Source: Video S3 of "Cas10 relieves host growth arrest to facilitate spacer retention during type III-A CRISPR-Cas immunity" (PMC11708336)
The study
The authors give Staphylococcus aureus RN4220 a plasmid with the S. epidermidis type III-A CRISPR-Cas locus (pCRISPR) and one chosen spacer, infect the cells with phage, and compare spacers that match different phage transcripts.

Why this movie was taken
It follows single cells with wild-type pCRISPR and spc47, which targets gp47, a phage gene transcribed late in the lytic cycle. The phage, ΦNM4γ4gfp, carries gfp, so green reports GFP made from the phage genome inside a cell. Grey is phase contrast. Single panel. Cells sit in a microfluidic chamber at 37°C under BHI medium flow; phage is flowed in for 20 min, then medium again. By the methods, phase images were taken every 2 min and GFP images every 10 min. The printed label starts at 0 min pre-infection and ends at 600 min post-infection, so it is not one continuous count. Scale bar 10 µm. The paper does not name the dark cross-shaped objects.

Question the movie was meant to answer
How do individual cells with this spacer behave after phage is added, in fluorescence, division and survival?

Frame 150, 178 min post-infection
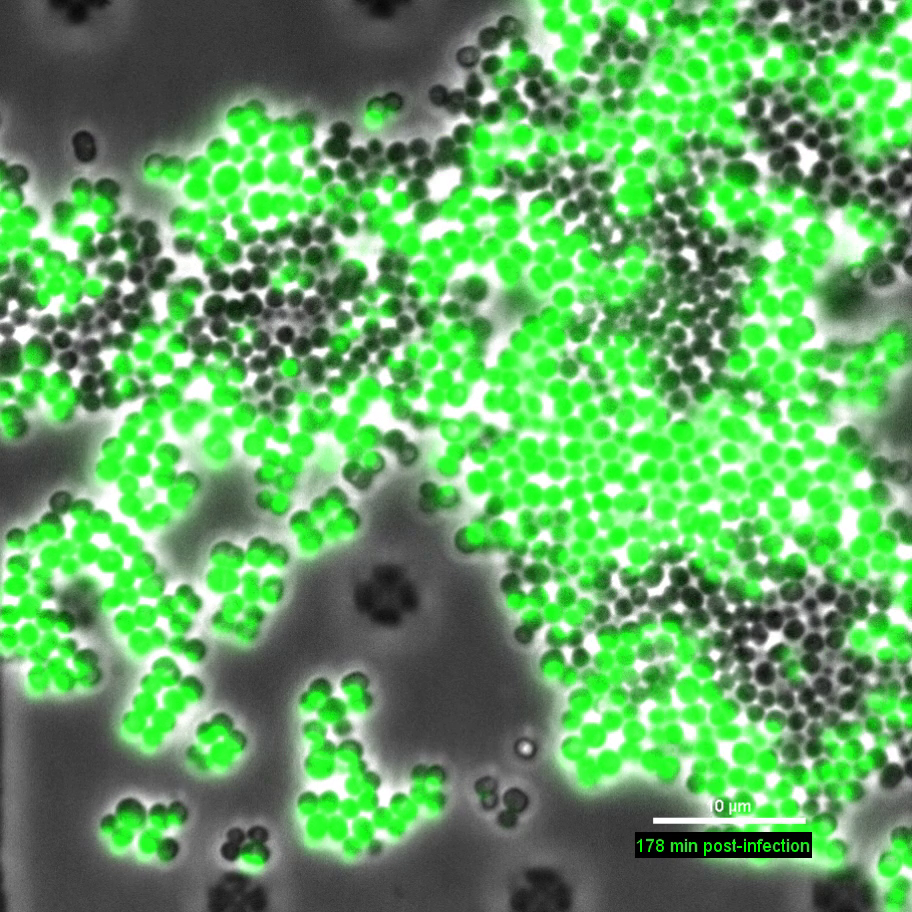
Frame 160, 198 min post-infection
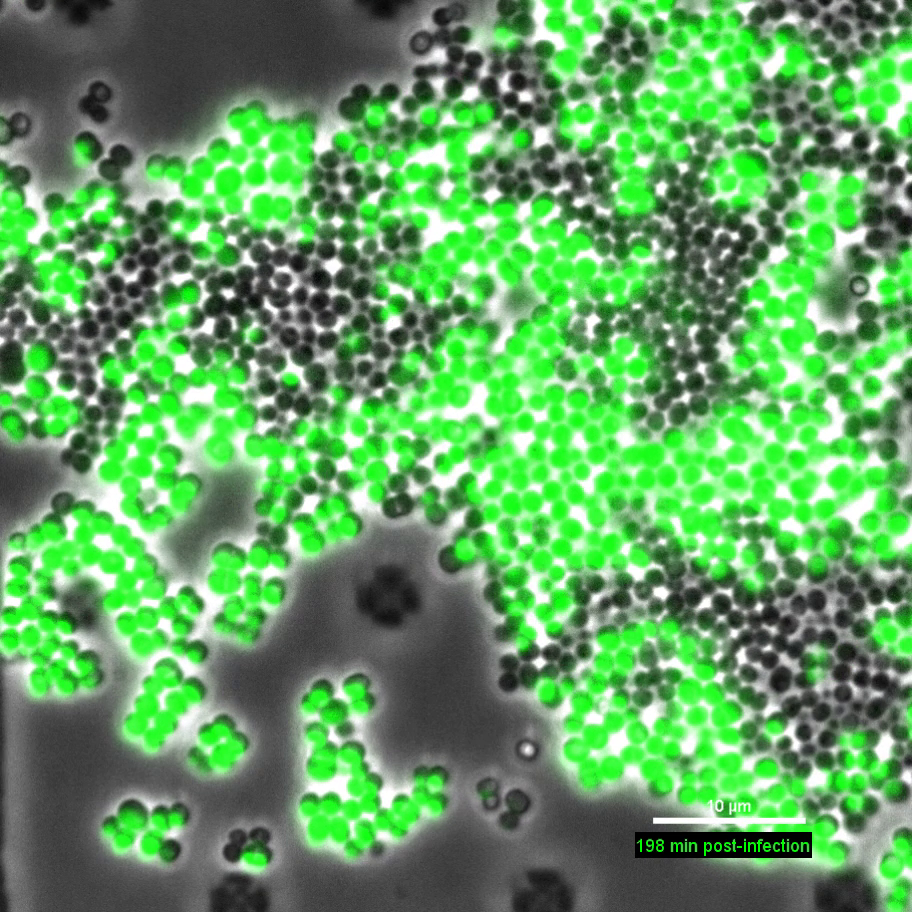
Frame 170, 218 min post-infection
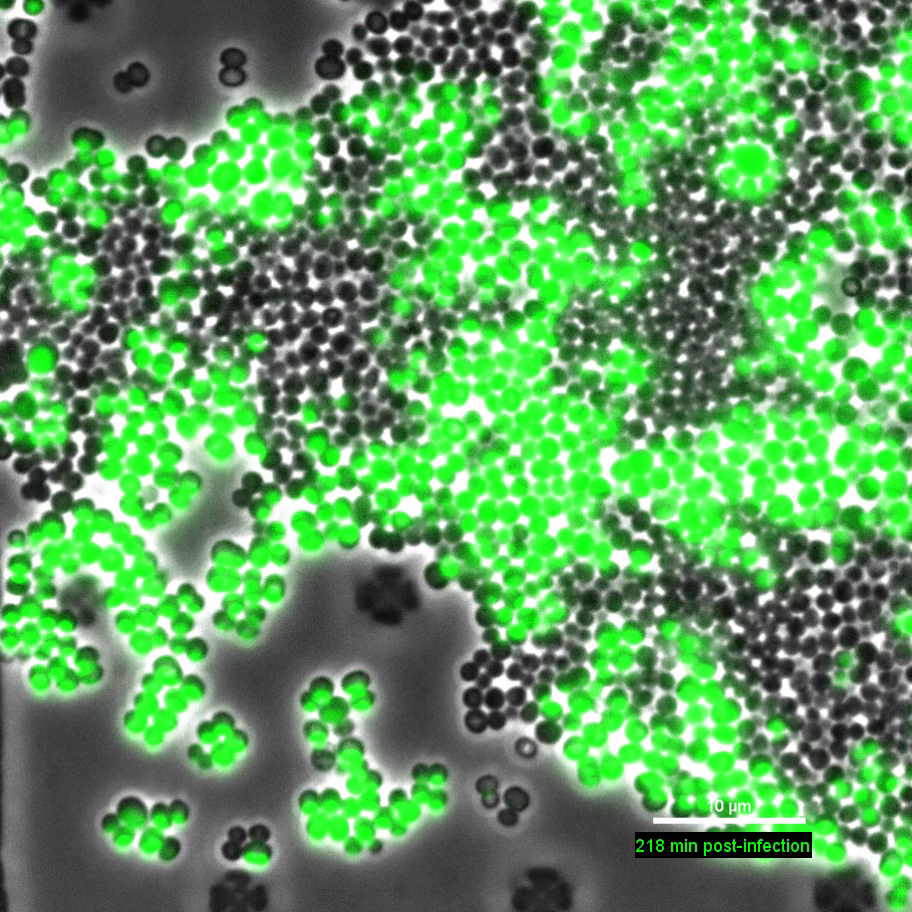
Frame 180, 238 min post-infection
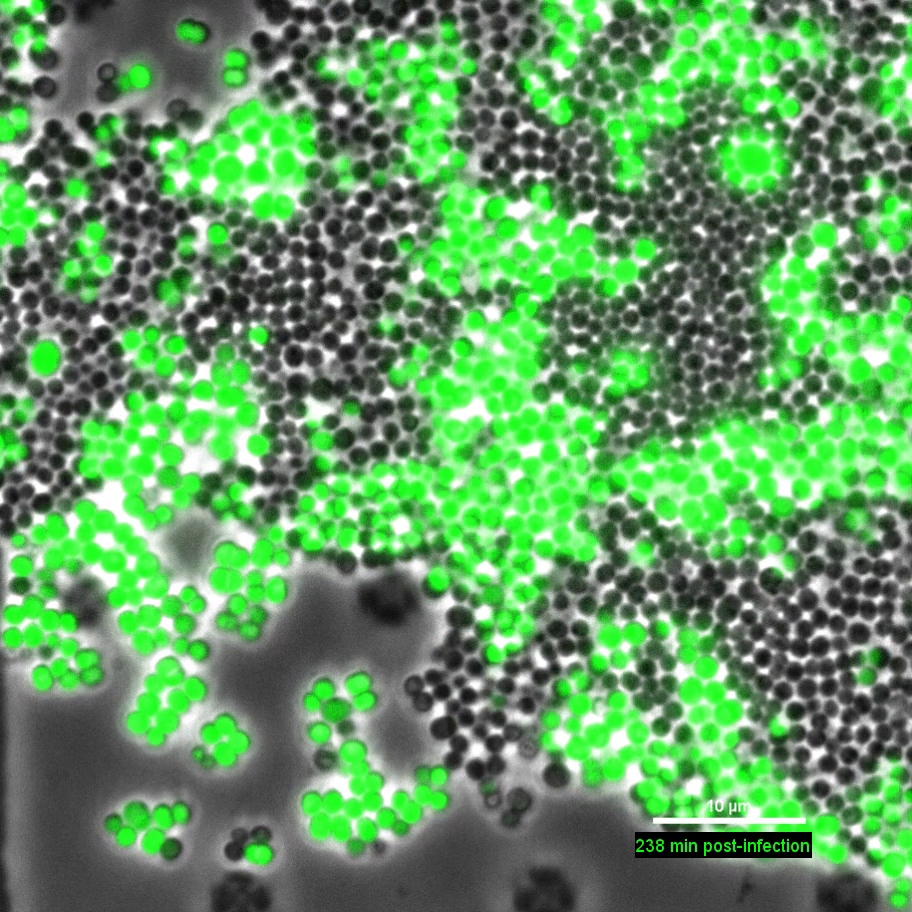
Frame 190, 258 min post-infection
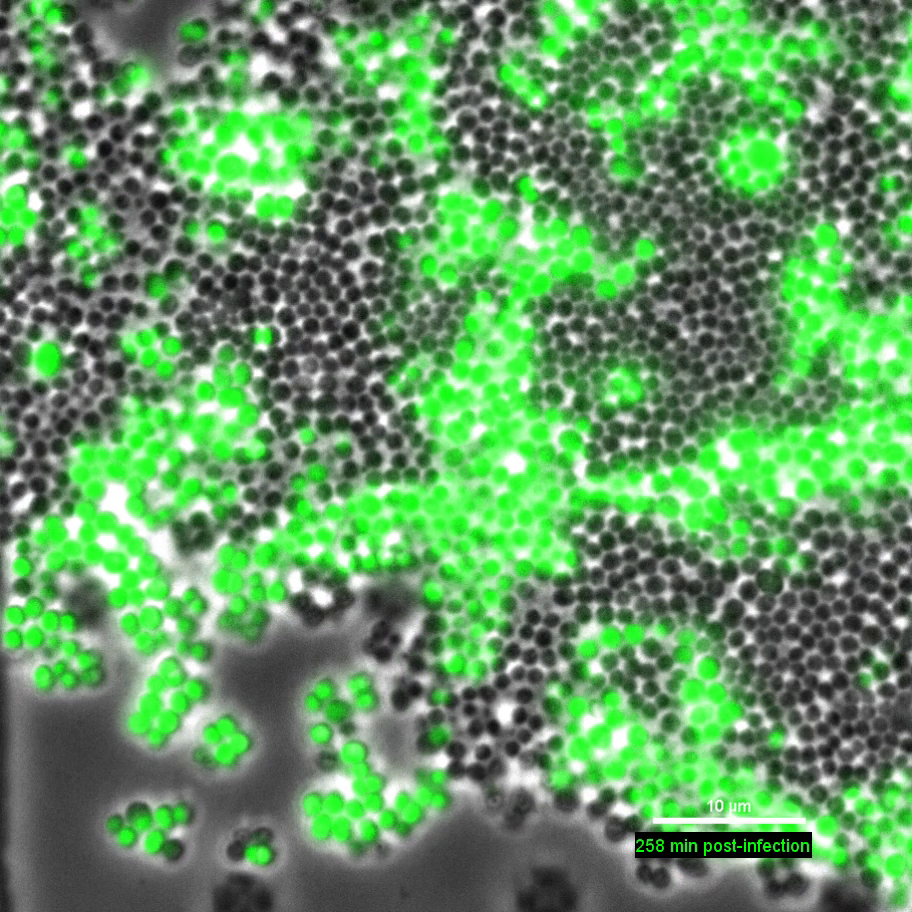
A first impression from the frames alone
Two kinds of 'GFP-negative' survivors: one territory keeps a faint GFP haze and smaller cocci, while the others look truly dark. Seen: in the close-ups from about 258 to 320 min, cocci left of the bright band look neutral grey, while those directly right of it are tinted by faint GFP and look smaller. The lower-right population is also grey. The band lies between the two sides, so scattered light from the band should tint both equally. The tint still covers much of the upper right at 600 min. Established: growth dilutes a stable protein unless it is made again. Inference: the right-hand clone may descend from infected cells that cleared late or keep a low level of phage expression, while the left clone escaped or stopped phage early. Uneven illumination, leaked GFP, a second cell layer or a focus difference could also explain it.

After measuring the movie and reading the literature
Green haze not shown to mark survivor lineage
The faint green tint over one patch of surviving bacteria is real in the picture, but three of the four other patches measured acquire it later and two near-GFP-free control movies show a weaker patchy tint once cells fill the chamber, so background glow plus blurred light from bright neighbours is more likely than a second kind of survivor.

The tests that would settle the cause, raw GFP, a flat field, uninfected packed cells, a z-stack and founder tracking, cannot be run from this compressed overlay. What follows separates what is seen from what is inferred.

Most cells carrying the late-targeting spacer light up with phage GFP and stop dividing, while non-green cells grow around them. The first reader saw two kinds of non-green survivor: a patch right of a bright band with faint green haze and smaller cells, and truly dark patches elsewhere.

The snapshot is right. At 320 min the right patch has a green excess of 10.5, the left 2.5, the lower right 0. At 20-30 pixels from bright cells the upper right reads 21 and other sectors 5.5-7, so distance alone does not explain it. Cells sit slightly closer on the right, 1.19 against 1.27 um.

The contrast is not stable. Three of four other patches become hazy: left from 1-3 to 20, lower right 0 to 13, upper left about 1 to 14, mostly by 410-440 min; the right peaks at 32 and all fade. The fourth, bottom left, stays near zero. Inherited GFP in growing cells should dim, not brighten.

All four other movies that became confluent show a patchy late haze, two of them spc15 movies with almost no green cells. One spc15 movie is strongly uneven, 13-14 in the centre and 0 in a corner. The tint is also visible in the paper's own spc15 panels. The apparent texture of green cells follows phase brightness as screen blending would make it, in the control too.

Several results count against my reading. Main-movie haze is about twice spc15 levels, with display ranges unknown. Right haze was present early, before the others. A blur model explains only about 60-70% of the right patch and fits poorly. Confluence time does not predict haze here, nor cell spacing in two controls. The darkest right founders read brighter, 32 (n=16) against 12 (n=23) and 0 (n=31), though close bright neighbours could cause that.

I therefore favour crowding background plus blurred neighbour light at about 70%, with weak phage-derived GFP in the right patch at about 15%. The source paper says uninfected cells took over and that crowding prevented following infected ones; recovery was shown by sorting. It does not describe two survivor classes in the passages read, and this movie does not establish them.

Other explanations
(a) Right cells inherit residual phage-made GFP or express it weakly: about 15%. For: early haze at matched distance, brighter darkest founders, unexplained blur residual. Against: core looked non-green at 40 min; haze rises rather than dilutes; appears in 3 of 4 other patches; blend-corrected texture gives no in-cell signal (weak test). (b) Halo of the band alone: rejected as sole cause. (c) Fixed uneven illumination alone: unlikely; haze peaks upper right in the main movie, lower right in S9, centre/lower right in S4, and moves from top to bottom in S1. Shading as a modifier cannot be excluded without flat fields. (d) GFP leaked by lysis: possible minor part, not separable; unnecessary for spc15 haze. (e) Second layer or focus change: likely part of the crowding term, not measured.

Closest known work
PMC11708336 (source, opened) is nearest: same movie; regrowth of GFP-positive cells after GFP loss shown by sorting and single-cell imaging. Left over: only an unexplained faint spatial haze, not a new biological result. PMC10888962 (preprint, passages opened): same conclusion and same inability to follow infected cells under overgrowth. PMC8308758 (passages opened): S. aureus autofluorescence, but peak is ultraviolet (about 280/328 nm), so it does not establish the green background here. PMC8509860 (search summary only): phenotypic survival to phage in structured environments. PMC8440029 (search summary only): pseudolysogeny, a framework for the rival. No paper on this haze was found in the seven searches made.

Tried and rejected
High-pass correlation of green with dark cell centres (0.56-0.87 in the right patch) looked like in-cell GFP, but excess follows (255-R), as in screen blending, and controls show the same sign. Confluence time failed as predictor of onset in the main movie. Blur-only model under-predicts the right and over-predicts the left early. Cell spacing failed as a general predictor (S1, S2). A 'cell-free mid' box in a check was discarded because it contains cells. Founder lineages were not traced; only patch-level darkness at 40-130 min was checked, and at f91-f131 few right-patch cells were dark (2-20 with g<60, medians 38-51).

